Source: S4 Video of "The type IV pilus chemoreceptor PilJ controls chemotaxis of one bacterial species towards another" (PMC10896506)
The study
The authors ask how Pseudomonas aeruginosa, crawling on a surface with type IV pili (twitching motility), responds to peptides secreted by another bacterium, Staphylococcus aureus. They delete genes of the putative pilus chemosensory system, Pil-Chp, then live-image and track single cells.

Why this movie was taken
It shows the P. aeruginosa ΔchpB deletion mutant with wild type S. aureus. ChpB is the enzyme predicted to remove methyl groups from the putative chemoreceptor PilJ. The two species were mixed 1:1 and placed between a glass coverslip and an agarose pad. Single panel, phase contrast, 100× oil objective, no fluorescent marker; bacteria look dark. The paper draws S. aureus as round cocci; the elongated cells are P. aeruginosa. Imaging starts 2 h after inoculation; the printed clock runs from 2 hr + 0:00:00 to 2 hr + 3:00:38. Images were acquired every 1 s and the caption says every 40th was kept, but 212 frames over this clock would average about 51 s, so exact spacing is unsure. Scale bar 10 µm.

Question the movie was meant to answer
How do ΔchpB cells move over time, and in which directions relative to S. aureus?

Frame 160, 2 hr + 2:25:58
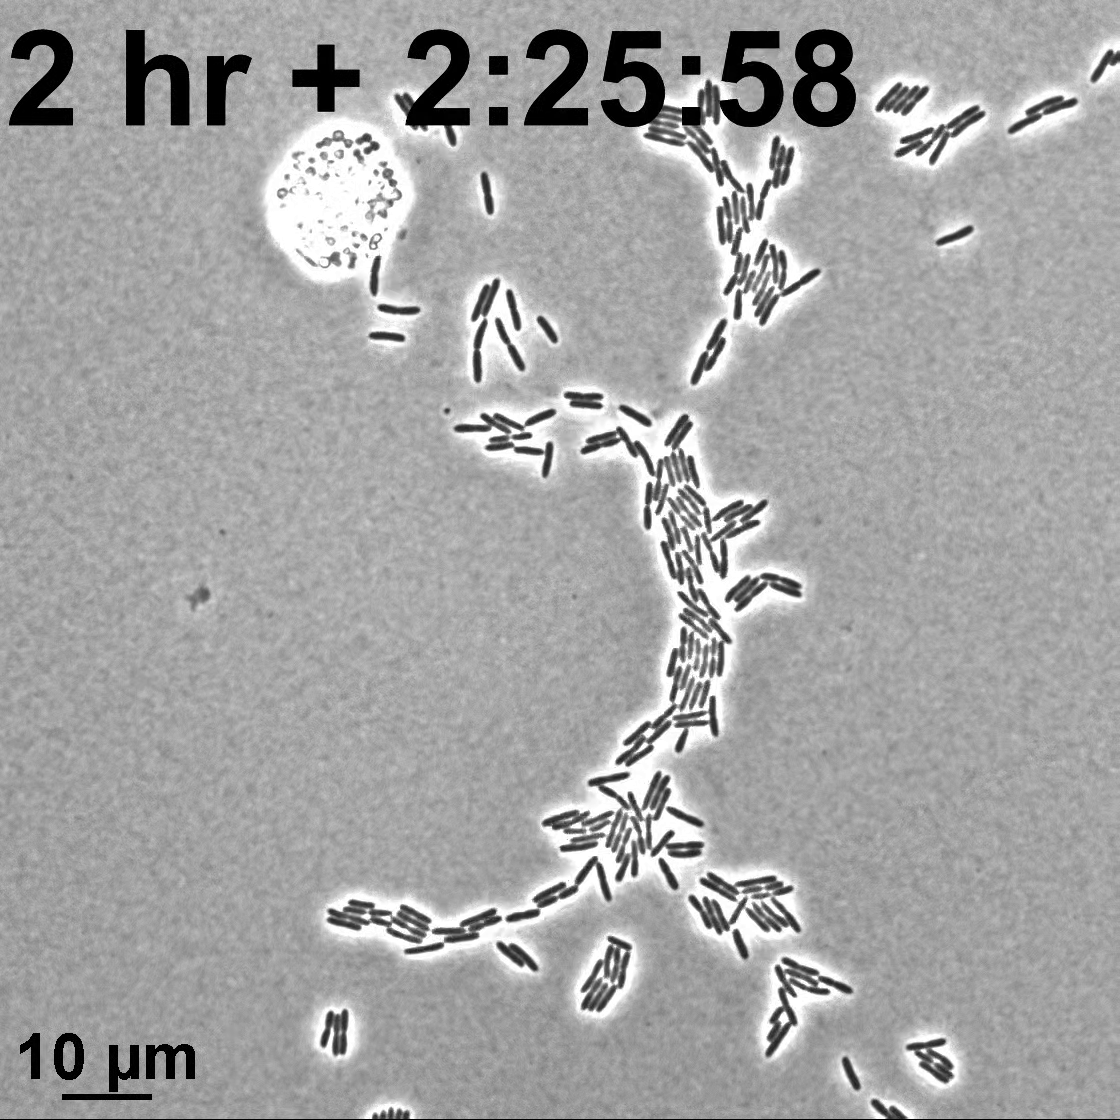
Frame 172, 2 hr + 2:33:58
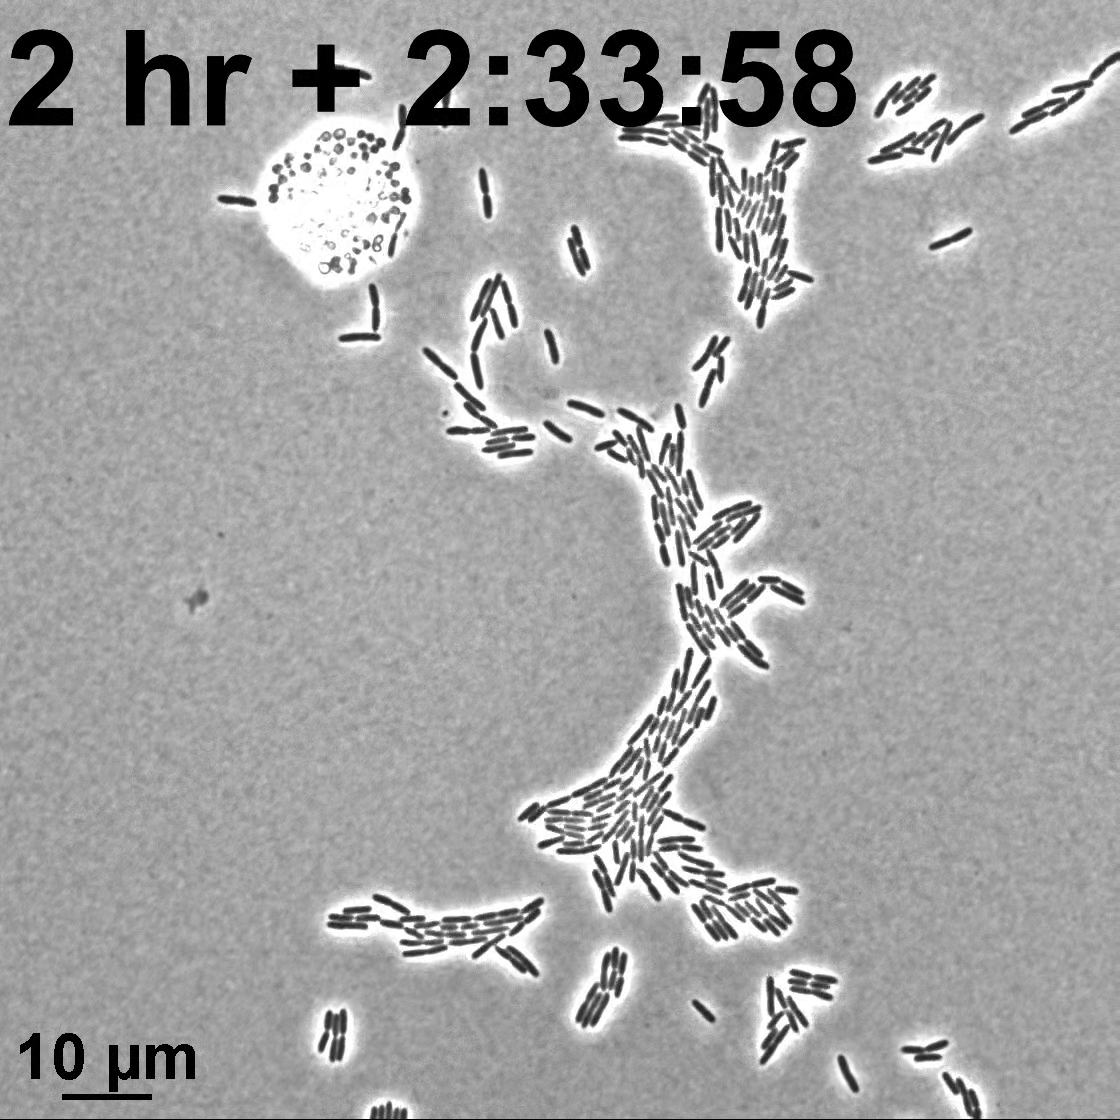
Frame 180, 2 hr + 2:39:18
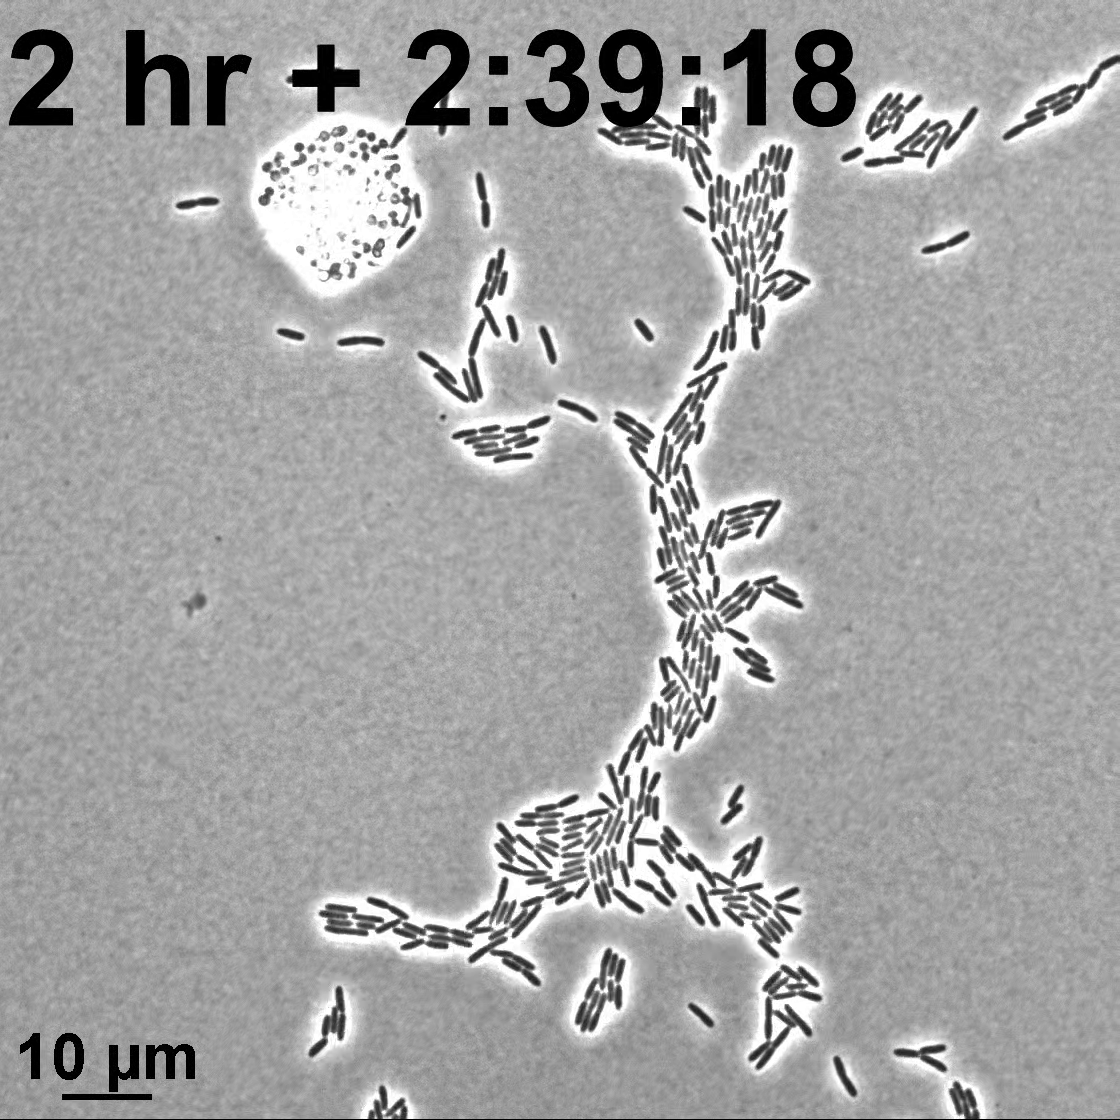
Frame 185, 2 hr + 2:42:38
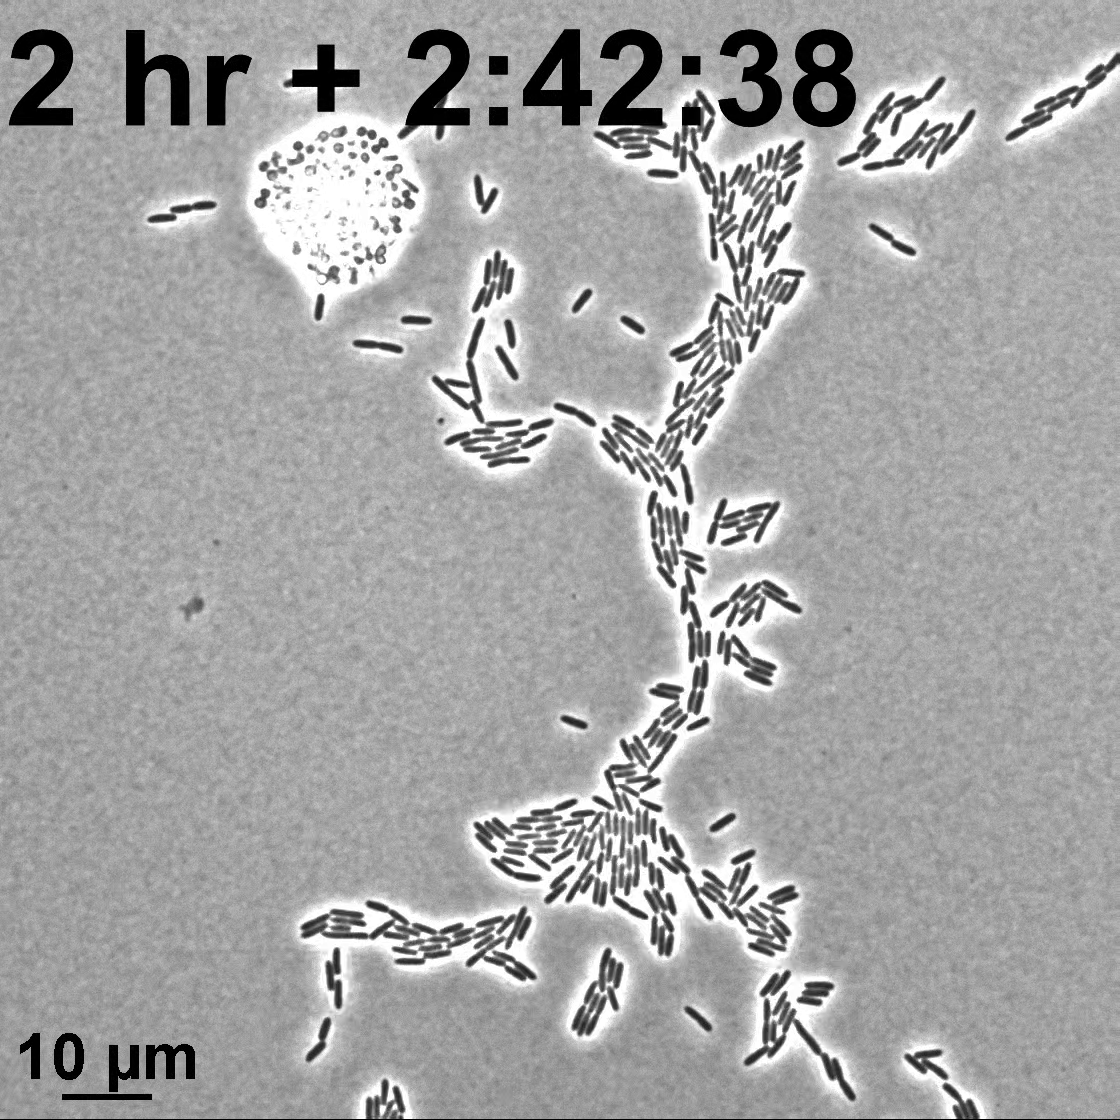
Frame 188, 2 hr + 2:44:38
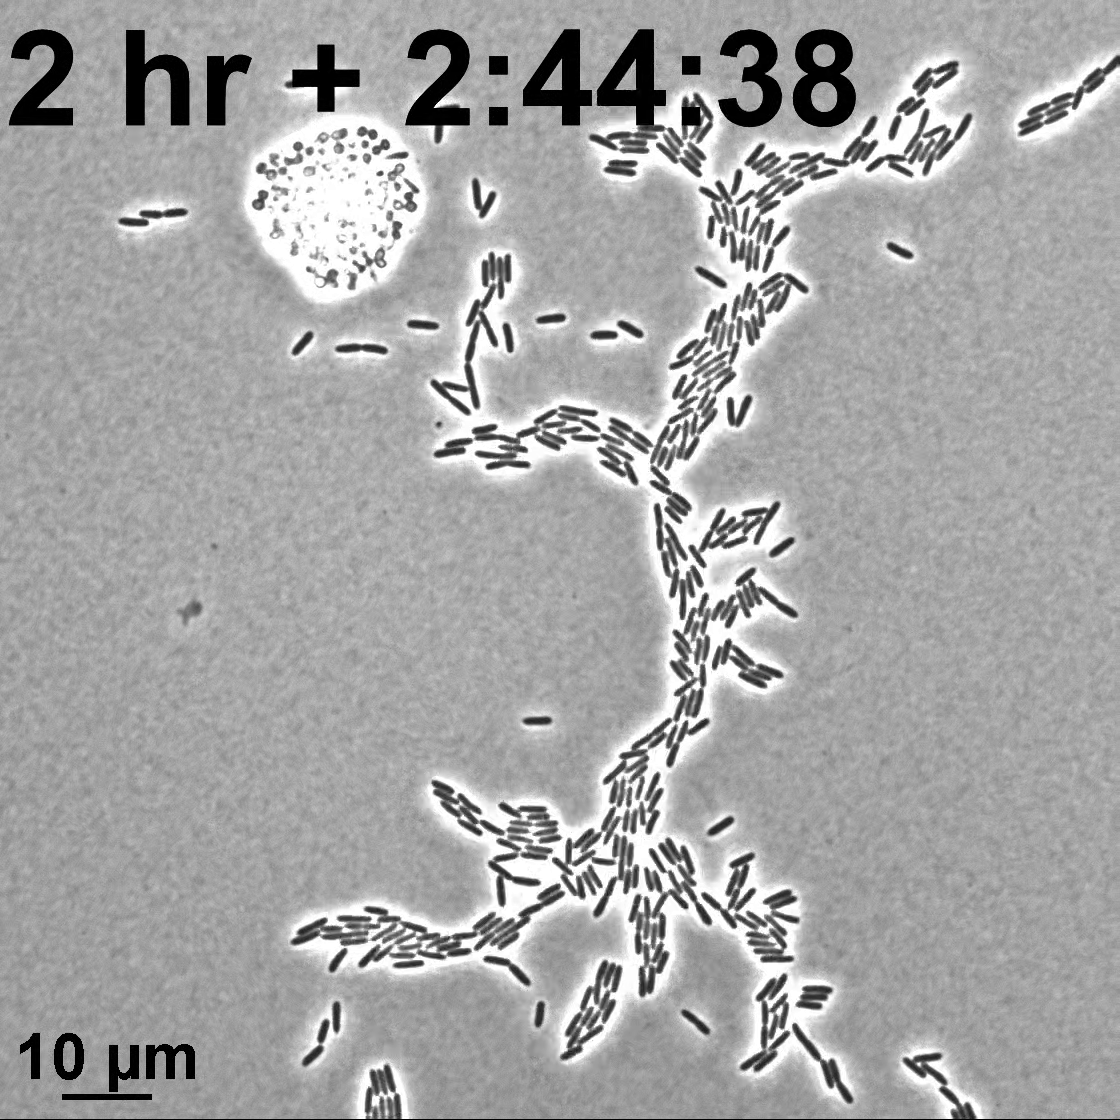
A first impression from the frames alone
Isolated rods sit still until they divide, then a daughter moves. The rod on the raft side of S. aureus stays nearly fixed from about 2:26 to 2:40 while it lengthens into an in-line pair. It is a V at 2:42:38, and by 2:46:38 one member has probably slid to the packet while the other stays. The lone rod beyond the front also stays nearly fixed from about 2:19 to 2:40, then appears as two near 2:42-2:44, one of which is soon missing. Established knowledge: in surface-attached P. aeruginosa, asymmetric division with unequal c-di-GMP can leave one daughter attached and one motile. Inference: division may supply some of the solitary explorers here, independent of S. aureus direction. Identity across frames is probable, not proven.

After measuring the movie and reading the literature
Lone rods divide; one daughter sometimes leaves
Both named solitary Pseudomonas rods (2 of 2) rested, divided in place and lost one daughter while the sister stayed longer, but in two other movies only 1 of 12 similar pairs lost a daughter soon after hinging, so division is not shown to be a trigger for movement.

First, what could not be shown. The claim that division triggers a daughter's movement needs onset times aligned to septation, many sister pairs, and a c-di-GMP reporter. There are too few clean divisions here for the first two and no reporter for the third. The nearest test I could run, whether short rods start moving more often than long ones after the same time at rest, was inconclusive in 3 of 3 movies.

What is seen is real. Both named rods, 2 of 2, rested, divided where they sat and lost one daughter first. The clearer lies beyond the raft. It arrived by moving, stopped at frame 147, and for 24 minutes crept under 2 um while growing from 3.9 to 6.6 um. At 184 the septum hinged, the still joined pair jumped twice, the daughters were separate by 187, and by 188 one had gone. Its sister stayed to the end.

The rod beside S. aureus is weaker. A moving packet left it behind already constricting. It grew from 5.1 to 7.0 um and folded into a V, but stayed so for almost five minutes; one member left just after a neighbour came alongside. Division and contact cannot be separated. In a third pair both members moved off within nine frames of separating.

The pattern is not general. One rod here left undivided and untouched. Scoring uncrowded pairs by eye, wild type monoculture gave 1 early loss in 5 and the flagellum-less delta-chpB strain with S. aureus 0 in 7, though some of those pairs may not have fully separated. The delta-chpB monoculture had too few lone rods to judge. Wild type coculture had almost no resting rods, and long ones left readily.

Long lone rods do leave less often than short ones in three movies. But rods that have already rested leave less often whatever their length, and those that rest longest become longest. Matching for rest time leaves ratios of 1.5-2.1 with intervals that include 1.

The best account is intermittent twitching over growth in place: after separation either half may pull away, and often neither does. That one member's pili did the pulling is inference; unequal c-di-GMP is untested.

The source paper describes movers, resters and intermittent motion, but the passages and Fig 2, S2 and S3 Figs contain no sister analysis. The nearest paper opened already reports daughters that leave the surface 5-10 minutes after division while others stay. What remains new is two anecdotes in another strain and setting.

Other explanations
(1) Asymmetric division with unequal c-di-GMP, about 12%. For: the front sisters differ sharply for 16 min. Against: 1 of 12 elsewhere; third pair both moved; no reporter, so untested here. (2) Contact with neighbours triggers departure, about 10%: fits the S. aureus-side pair and most residents, not the front rod. (3) Cell-cycle gating of movement, small share: the matched test was inconclusive in 3 of 3 movies (ratios 1.7, 2.1, 1.5; all intervals include 1). (4) Identity swap: excluded for the front rod within the 40 s sampling, unlikely for the second up to 189. (5) Drift: excluded; about 0.1 um/frame against 2.5-3.6 um steps.

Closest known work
Nearest opened: PMC10259483 (passages). PAO1 twitching on hydrogels; tracks from one division are bimodal (about 27 min, or 5-10 min then detachment), read as a phenotypic difference between daughters in agreement with Laventie et al. 2019 (not found in my search, not opened). Same: one daughter stays, one leaves soon after division. Differs: departure is detachment into flow, WT, no S. aureus. Left as new: only that two delta-chpB pairs under agarose beside S. aureus show a crawling version. PMC3861689 (passages): unequal c-di-GMP after division through an asymmetrically partitioned phosphodiesterase; swimming. PMC5515259 (opened): no match for division terms. Abstracts only: PMC6615863, surface-sensing heterogeneity; PMC5856753, polar adhesion and daughter rearrangement.

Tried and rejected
Still-until-division as a rule: the rod at (534,718) left undivided; the front rod itself arrived by moving. One-stays-one-leaves as a rule: 1 of 12 in S1 and S10. Length as evidence of a trigger: raw difference present in three movies and after resampling by track in residents (short minus long 0.035, 0.049, 0.049 per frame), but not after matching for rest time (1.7 [0.6-13.5], 2.1 [0.7-8.0], 1.5 [0.8-3.3]). Limits: departures into contact are not counted; a divided pair losing one member is not counted as a departure, which biases against long rods; exposure flashes in S1 and S10 cut tracks. Not run: shuffled onset times against septation (too few clean divisions), 1 s tracking (not in the file), c-di-GMP reporter or pole marker (none). One empty run, replaced by a check.

